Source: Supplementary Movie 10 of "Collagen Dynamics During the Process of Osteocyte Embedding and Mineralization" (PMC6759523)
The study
The authors use long-term live imaging of primary bone cells from transgenic mice to follow collagen assembly and how cells of the osteocyte lineage differentiate and embed in bone matrix.

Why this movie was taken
To follow individual reporter-positive cells over time. Cells isolated from the calvaria of 7 to 8 day old Dmp1-Cre/tdTomato mice are grown in osteogenic medium. Left panel: tdTomato (red), switched on permanently by Cre under the 10 kb Dmp1 promoter and aimed at preosteocytes and osteocytes (some late osteoblasts also express it). Right panel: DIC of the same field, showing all cells. Widefield, 20x objective, one image every 30 min; the printed clock is in days, from 3.0 d to 5.8 d. Full fields are 450 × 335 µm, but the movie may be cropped; no scale bar is seen in the two frames checked. The movie plays once forward, then in reverse; a white arrowhead in the reverse part marks one cell to track back in time.

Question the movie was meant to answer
Where do tdTomato-positive cells come from, and how do they behave over this period?

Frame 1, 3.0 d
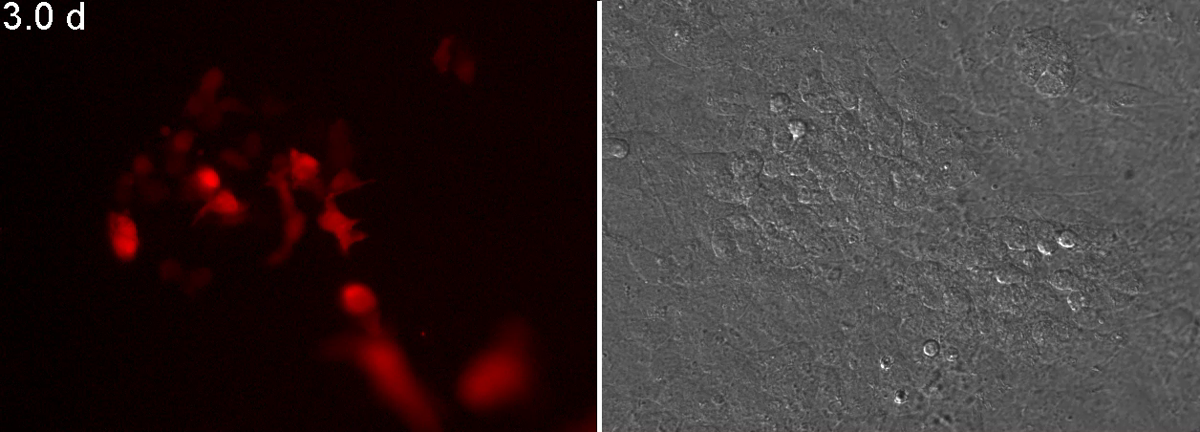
Calvarial bone cells in this culture are being driven along the osteoblast lineage. Osteoblasts secrete a collagen-rich matrix that later mineralizes, and in bone some become buried in it, extend dendrites and mature into osteocytes. Dmp1 switches on late in that path. Here Dmp1-driven Cre permanently turns on tdTomato, so the signal records that a cell or its ancestor once activated the promoter, not that Dmp1 is active now. New positive cells could therefore arise by fresh activation, division of a labelled cell or migration into view, and following individual cells should separate these routes.

At day 3.0 the labelled population is already established but patchy. Most positive cells sit within one crowded, cobblestone-like cluster in DIC, probably an early bone-forming focus, while a second dense cluster nearby is largely unlabelled and most surrounding cells are negative. Crowding alone thus does not predict labelling. Positive cells range from rounded to elongated to angular with short, pointed processes, suggesting mixed motility or maturity; none shows an extensive dendritic network. Dim cells may have recombined recently, with tdTomato still accumulating, but cell thickness and focus also affect widefield brightness, and the large labelled cells outside the cluster are clearly blurred. One frame cannot show embedding or mineralization.

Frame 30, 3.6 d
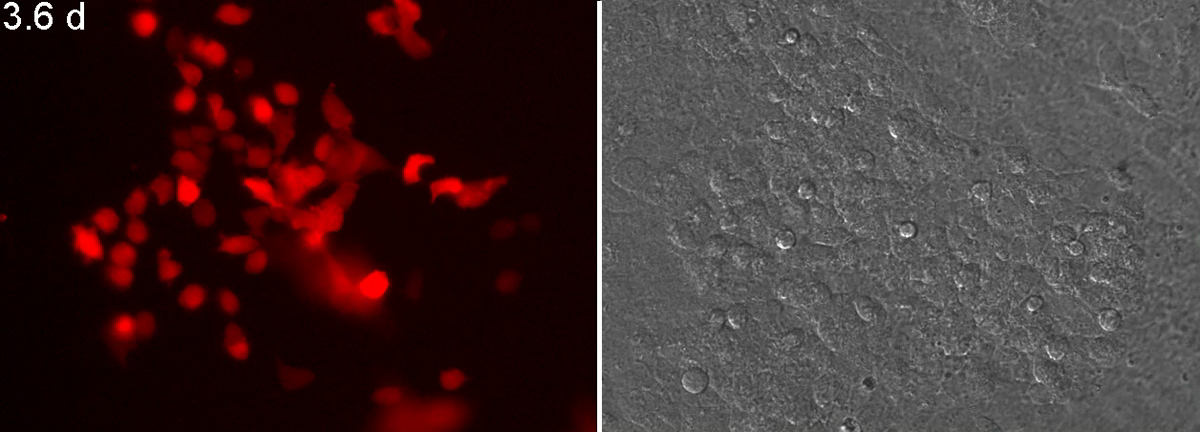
The labelled population has expanded quickly, from roughly 30 cells, many of them barely visible, to more than 60 in about 14 hours. Faint cells within and around the first cluster brighten over successive time points, and further faint cells appear beside them, which fits recent Dmp1-Cre recombination followed by tdTomato build-up. The rise is close to one doubling, so numbers alone cannot exclude division; the stronger evidence is that cells brighten from a faint start, whereas daughters of bright cells should be born bright. Cells entering view may add a few.

Faint positive cells now also appear in or near the second, previously unlabelled cluster, suggesting that it is reaching the same stage later.

Labelled cells remain mobile. Angular cells at the cluster's edge stretch and move into the gap between clusters, while many on the opposite flank become compact and well separated. One large blurred cell travels toward the cluster, passing a bright cell that stays nearly in place while briefly becoming spindle-shaped. Its persistent blur suggests migration at another depth. Activating Dmp1-Cre therefore does not mean a cell is already trapped in matrix.

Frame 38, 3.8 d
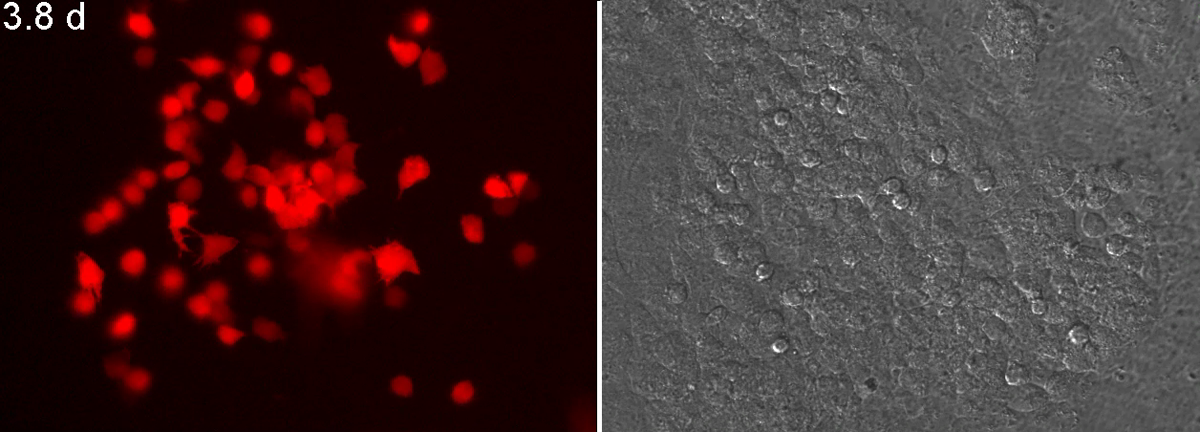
Labelled cells are now mainly changing shape and position, and their number rises far less than before. Over about four to five hours, some begin to put out thin processes. The bright cell beside the large blurred one is smooth and compact at first, then grows several short spikes and keeps them while its body spreads. Left of the central group, two neighbours also become spiky, one with branched extensions reaching toward the other. These could be early dendrites, but migrating cells make similar actin-based protrusions and retraction fibres. An isolated cell toward the second cluster shows this ambiguity, growing a long thin tail and then losing it as it compacts.

Meanwhile the central cells pack into a tighter group. The angular cells that had stretched into the gap retract, and some join it, so that spreading was reversible. Contraction and cell-cell adhesion probably drive this, though some of the brightness there must come from overlapping cells.

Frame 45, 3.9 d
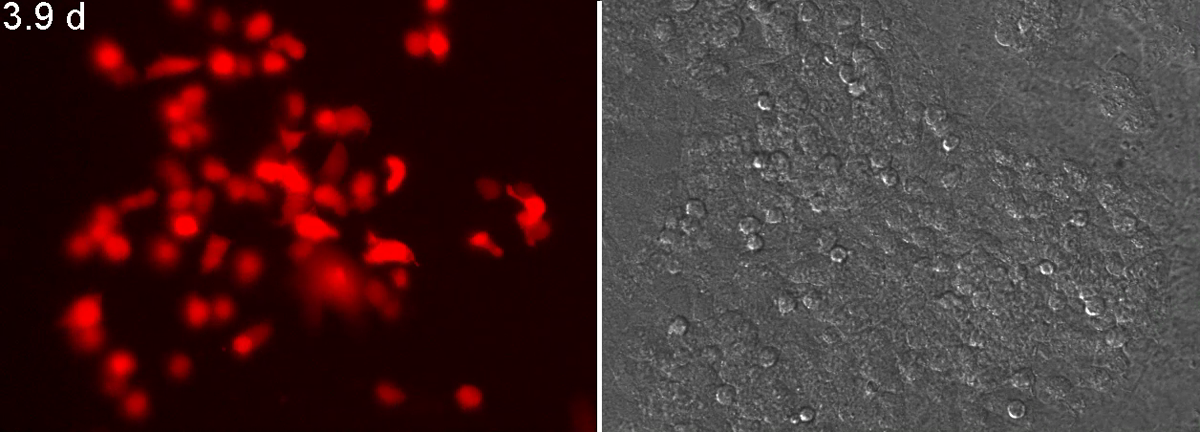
The labelled cells keep remodelling their shape and contacts, and most of the thin processes seen earlier prove temporary. The spiky cell with branched extensions pulls them in over roughly an hour and becomes a smooth, bright oval, while its neighbour stays wedge-shaped with blunter extensions. This weakens the early-dendrite reading for that pair: fast withdrawal fits actin-based protrusions or retraction fibres better than stable dendrites. Rounding can precede mitosis, but no division follows here by 3.9 d. The star-shaped cell beside the large blurred cell passes through a blocky form, then elongates and keeps only a few spikes, mainly at one end, as if polarizing.

The tight central group also loosens into separate cells and short chains, so its compaction was reversible, while cells on the left flank draw into small clumps. Contacts are probably being made and broken as cells crawl, with no sign yet of matrix holding them in place. The labelled number changes little, suggesting recruitment has slowed.

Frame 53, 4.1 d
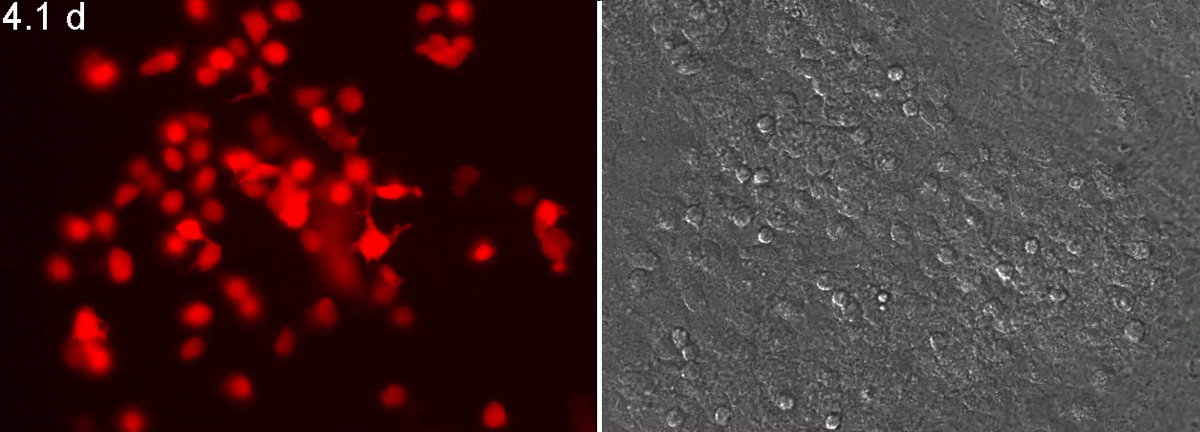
The labelled cells are extending processes again, so Dmp1-Cre-positive cells appear to cycle between smooth and spiky states rather than progress steadily toward a dendritic shape. The bright cell beside the large blurred one first stretches into a smooth bar, loses most of its spikes, then shortens. Late in the interval it becomes star-shaped, with long thin processes, one reaching toward labelled neighbours. An upper cell also changes from slender to star-shaped and trails a long tail. Such rapid growth suggests actin-driven protrusion or strands left as the body retracts; only persistence would favour true dendrites.

In the central group, two bright bodies move apart with thin, irregular material between them, then rejoin a crowded chain. This probably reflects neighbours pulling apart while still adhering, although division cannot be excluded without a clear mitotic figure. The large blurred cell elongates toward this group, still at another depth. The labelled number changes little, and continued rearrangement argues against firm embedding.

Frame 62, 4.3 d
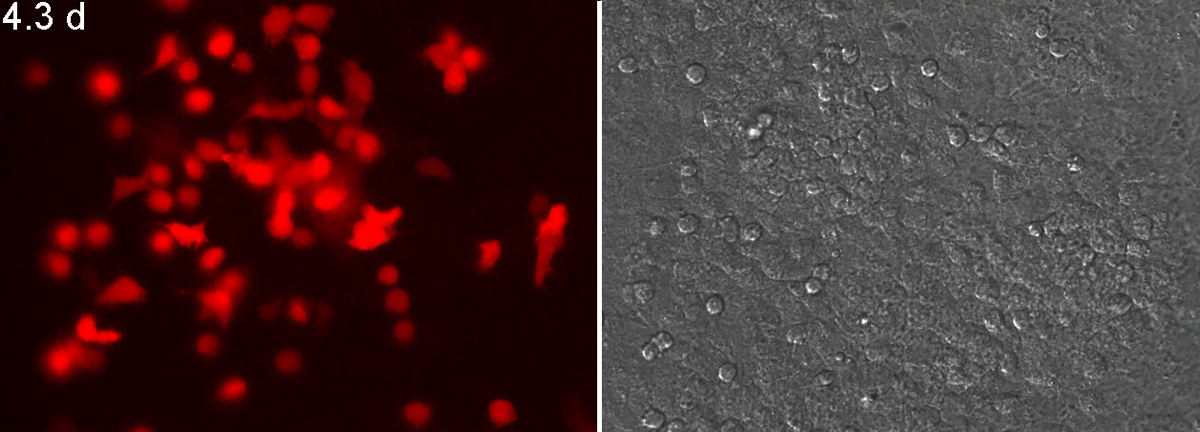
The labelled cells again trade long processes for compact bodies and new contacts, which strengthens the view that many of these extensions are transient. The star-shaped cell beside the large blurred one loses the strand toward its neighbours within about half an hour and shortens its other long process over roughly an hour more, becoming a broad body with short spikes. That is probably actin-based retraction, and too quick for stable dendrites. The flatter labelled neighbour then rounds up, curves and moves against it, so the two now form one ragged mass; contact or overlap is likelier than fusion.

Not every cell follows the same timing: one on the left flank turns from smooth to spiky and stays so for roughly three hours. In the central group, a cell becomes star-shaped, then elongates into a chain with its neighbours. The large blurred cell withdraws its extension, leaving a glow behind this group, probably because it has moved beneath or above it. The labelled number changes little, and continued crawling still argues against firm embedding.

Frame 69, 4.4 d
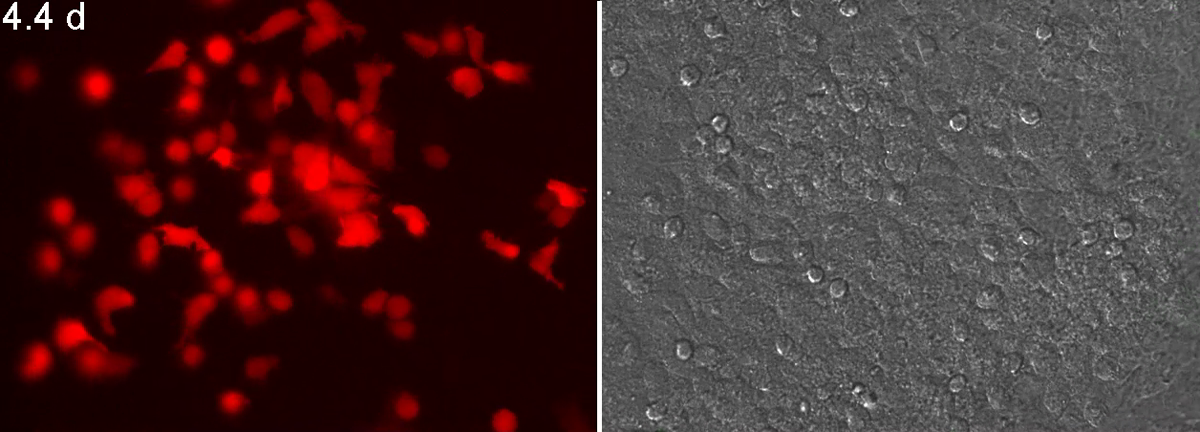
Labelled cells now mostly disperse from some contacts while making others. The ragged two-cell mass smooths into a bar over about an hour, stretches, then separates: one cell moves away toward the second cluster, while the other draws out a pointed tail, pulls it in and settles against the central group. Because two cells had been seen to come together, this favours temporary adhesion or overlap over fusion or division.

The tight rosette above the gap also opens into separate, elongated cells. Near the second cluster, one long labelled body resolves into two angular cells; these were probably overlapping neighbours, though division cannot be excluded. Meanwhile, the central cells gather again and fan out broad, pointed edges, probably by actin-driven spreading.

A spiky cell on the left flank keeps its short processes for about 3.5 hours while its body lengthens, making it a better candidate for dendrite formation. The labelled number stays similar, and this mobility again argues against firm embedding.

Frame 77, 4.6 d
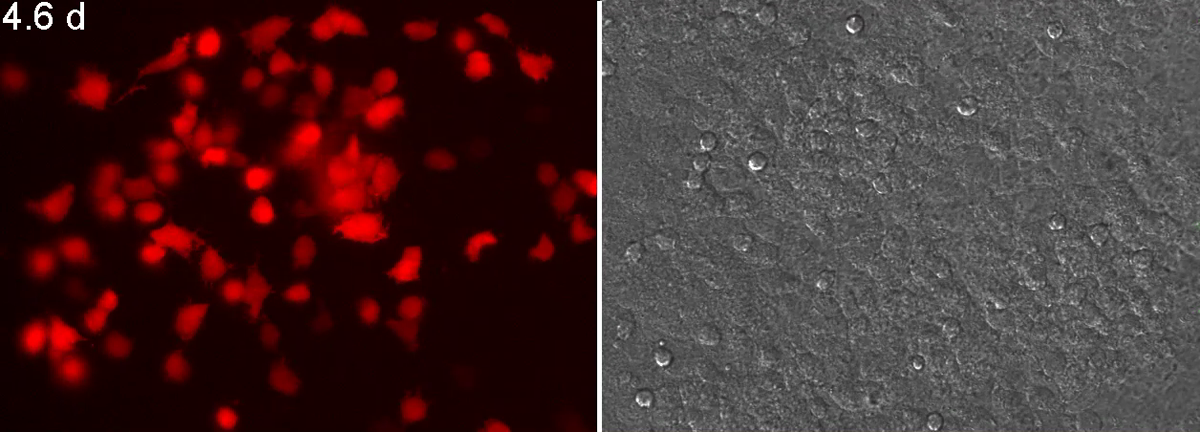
The labelled cells now differ more clearly in how long they hold a shape: most still remodel within an hour or two, but a few keep their processes. The elongated spiky cell on the left flank stays nearly in place with a ragged, short-spiked outline for about four more hours, strengthening it as a candidate for early dendrite formation. The bright cell at the lower edge of the central group also keeps short spikes while its body broadens and flattens. An isolated upper-left cell turns from smooth to spiky early on and stays so.

Elsewhere, the cell that left the two-cell mass rounds up, then respreads within about an hour as one cell, so this was probably contraction and brief loss of adhesion, not mitosis. In the central group, one bright body pulls out of the overlapping stack and reveals dimmer neighbours. The labelled number rises modestly, and a few very faint, isolated cells become visible in previously dark areas on the second-cluster side, which may be new recombination. DIC shows no clear mineral. Local stability need not mean embedding, since neighbours keep crawling.

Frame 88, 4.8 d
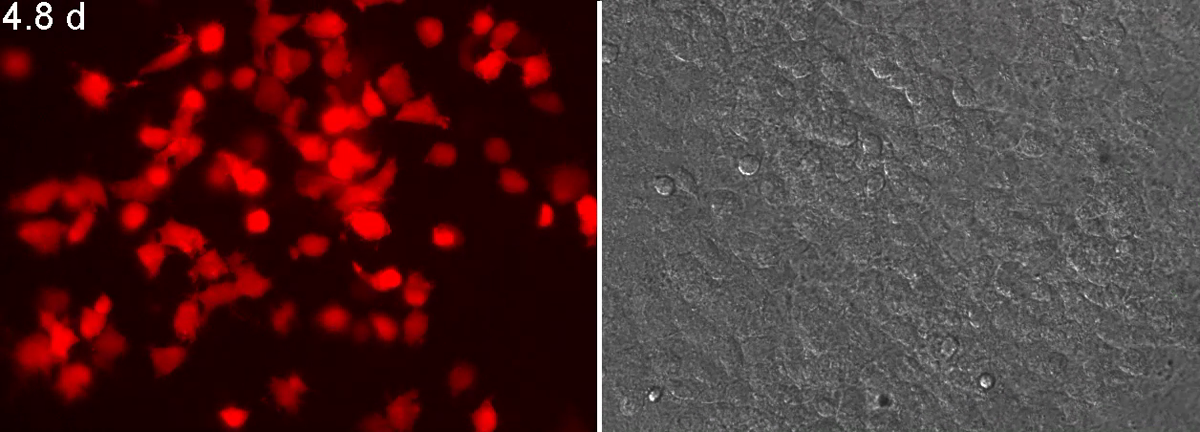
More cells are switching on the reporter, a second wave of recruitment: the labelled count rises by about a quarter in five hours. Several faint cells below the central group and toward the second cluster, isolated in otherwise dark areas, brighten steadily while staying nearly in place. That favours recent Dmp1-Cre recombination with tdTomato building up over division of a bright cell. Separation of overlapping cells and cells entering at the edges probably add to the count.

Meanwhile the central cells unstack and slide past one another, so even the most crowded ones remain unconfined. The hazy stack opens into rounded bodies above and curved, elongated cells below, with gaps between them; cells along its upper edge later spread into pointed, wedge-like shapes. Left of the group, a spiky cell and its smooth neighbour close up into one mass, probably by adhesion or overlap.

The bright cell at the group's lower edge lengthens its spikes for an hour or two, then withdraws most of them, which weakens it as a dendrite candidate; the ragged left-flank cell stays near its place and remains the better one. An angular cell below the group rounds up for about three hours, then stretches out a tail without visibly dividing, again suggesting contraction and respreading.

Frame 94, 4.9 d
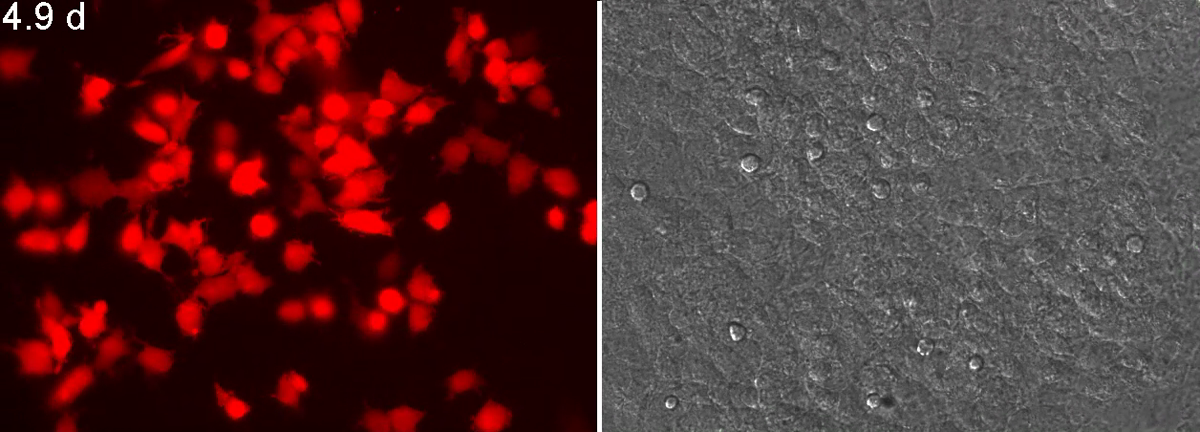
The labelled cells keep switching between spread and rounded shapes, but one small neighbourhood is much steadier than the rest. Left of and below the central group, a ragged cell and the chain beside it hold their places for about three hours. The ragged cell sharpens and lengthens its processes, and it and a neighbour come to border a small, round unlabelled gap, perhaps shaped by an unlabelled cell or by matrix. This is a better setting for early dendrite formation, although embedding is unproven.

Nearby, one dim cell becomes triangular, elongates, then rounds up with short spikes. The bright cell at the group's lower edge smooths its outline and regrows spikes, confirming that its processes are reversible. The mass left of the group resolves into a sharp cell and a blurred round one that was already partly visible behind it, so this is unmasking by movement rather than division. The sharp cell briefly draws out a tail and retracts it.

Round, bright-rimmed cells look more numerous in DIC than at 4.8 d, but similar ones were visible before that blurred moment, so this is probably a return of focus rather than a wave of rounding. The labelled number rises a little more as faint cells continue to brighten.

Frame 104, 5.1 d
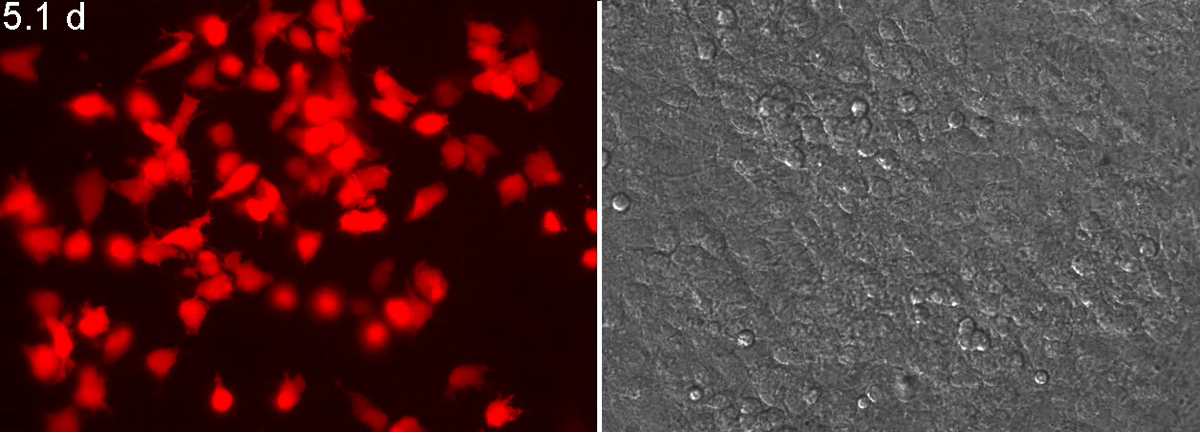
The labelled cells continue to make and break contacts, but more slowly: typical movement over two hours is now about a third of what it was before 3.9 d, so the population has been settling gradually. More adhesion, crowding, matrix or maturation could each contribute. Even so, the strongest protrusions near the central group are temporary. The bright cell at the group's lower edge extends fine spikes and a trailing strand, then pulls most of them in within roughly two hours, ending as a compact, smoother oval. This again fits actin-based protrusion and retraction better than stable dendrites.

To its left, the rounded cell moves up against the sharp-edged one, and they briefly form an arch before resolving into two separate bodies, probably by temporary adhesion or overlap. On the other side, an isolated rounded cell stretches into a spindle without visibly dividing, as if polarizing to crawl.

The ragged left-flank cell changes from a many-spiked to a more wedge-like shape but stays near its place, so it keeps its position better than its exact processes. It remains an early-dendrite candidate, less firmly than before. Labelled number changes little, and DIC shows no clear mineral.

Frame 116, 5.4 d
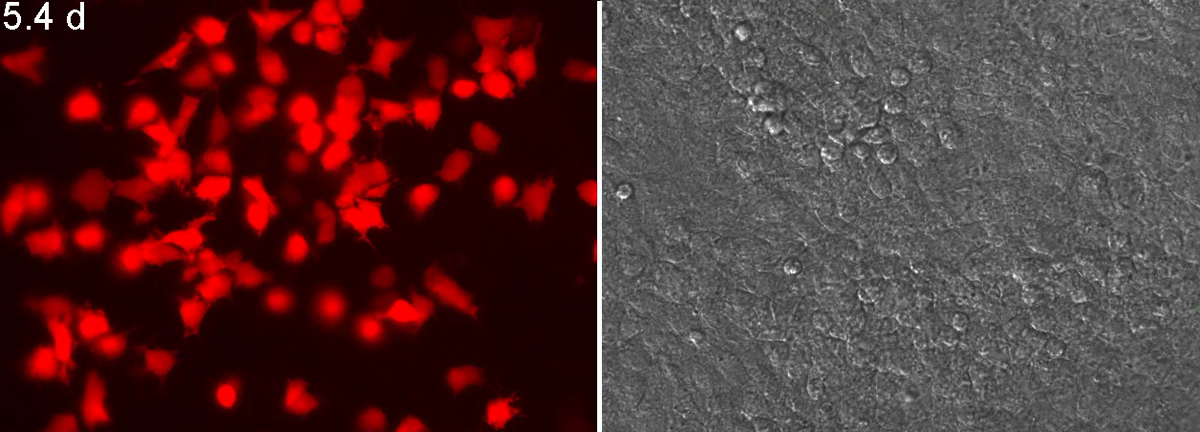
The labelled cells in the central group loosen their packing without scattering: the crowded stack resolves over several hours into two short columns of rounded bodies that still touch. Weaker cell-cell adhesion or changing cortical tension could explain this. A dim cell below them spreads into an angular shape, then narrows. Faint signal was already present there, so unmasking is likelier than fresh recombination.

The bright cell at the group's lower edge goes from smooth block to spiky star, while its flatter neighbour keeps a ragged edge and shifts little, so adjacent cells differ in protrusive activity. To their left, the arched pair separates, one body briefly touching the next cell over, then rejoins, supporting reversible contact. The isolated spindle rounds up within about two hours and stays round, so its apparent polarization did not lead to sustained crawling.

The ragged left-flank cell still holds its place, and a lower-right cell keeps its spikes throughout. Both remain early-dendrite candidates, but DIC shows no clear mineral and embedding remains unproven.

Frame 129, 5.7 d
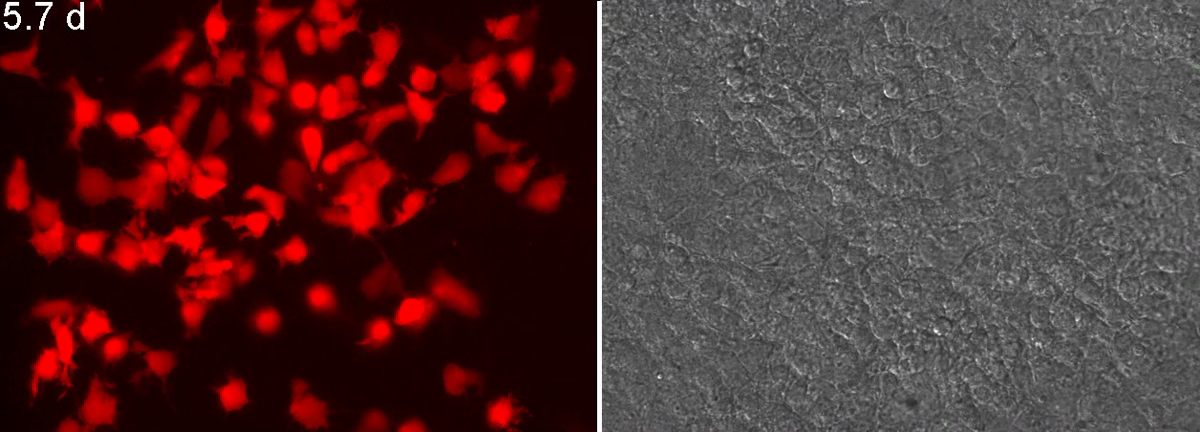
The labelled cells around the central group are reorganizing contacts by crawling, so even at day 5.7 this region is not locked in matrix. A dim cell below the stack stretches toward its left neighbour, briefly bridging the gap, then shifts toward the bright lower-edge cell and flattens against it. That bright cell loses its spiky outline within a ragged mass of overlapping neighbours; contact or overlap is likelier than fusion. The arched pair closes up, then resolves into two pointed cells, again showing reversible adhesion. The isolated rounded cell respreads into a curved, fringed spindle without dividing, so its rounding was not a lasting arrest.

Within the stack, one cell keeps a teardrop shape for several hours, probably anchored at its tip, while its neighbour arches beside it. The ragged left-flank cell and the spiky lower-right cell remain steadier, preserving them as early-dendrite candidates. Bright rims fade from most rounded cells in DIC, but focus varies, so this cannot establish spreading or embedding.

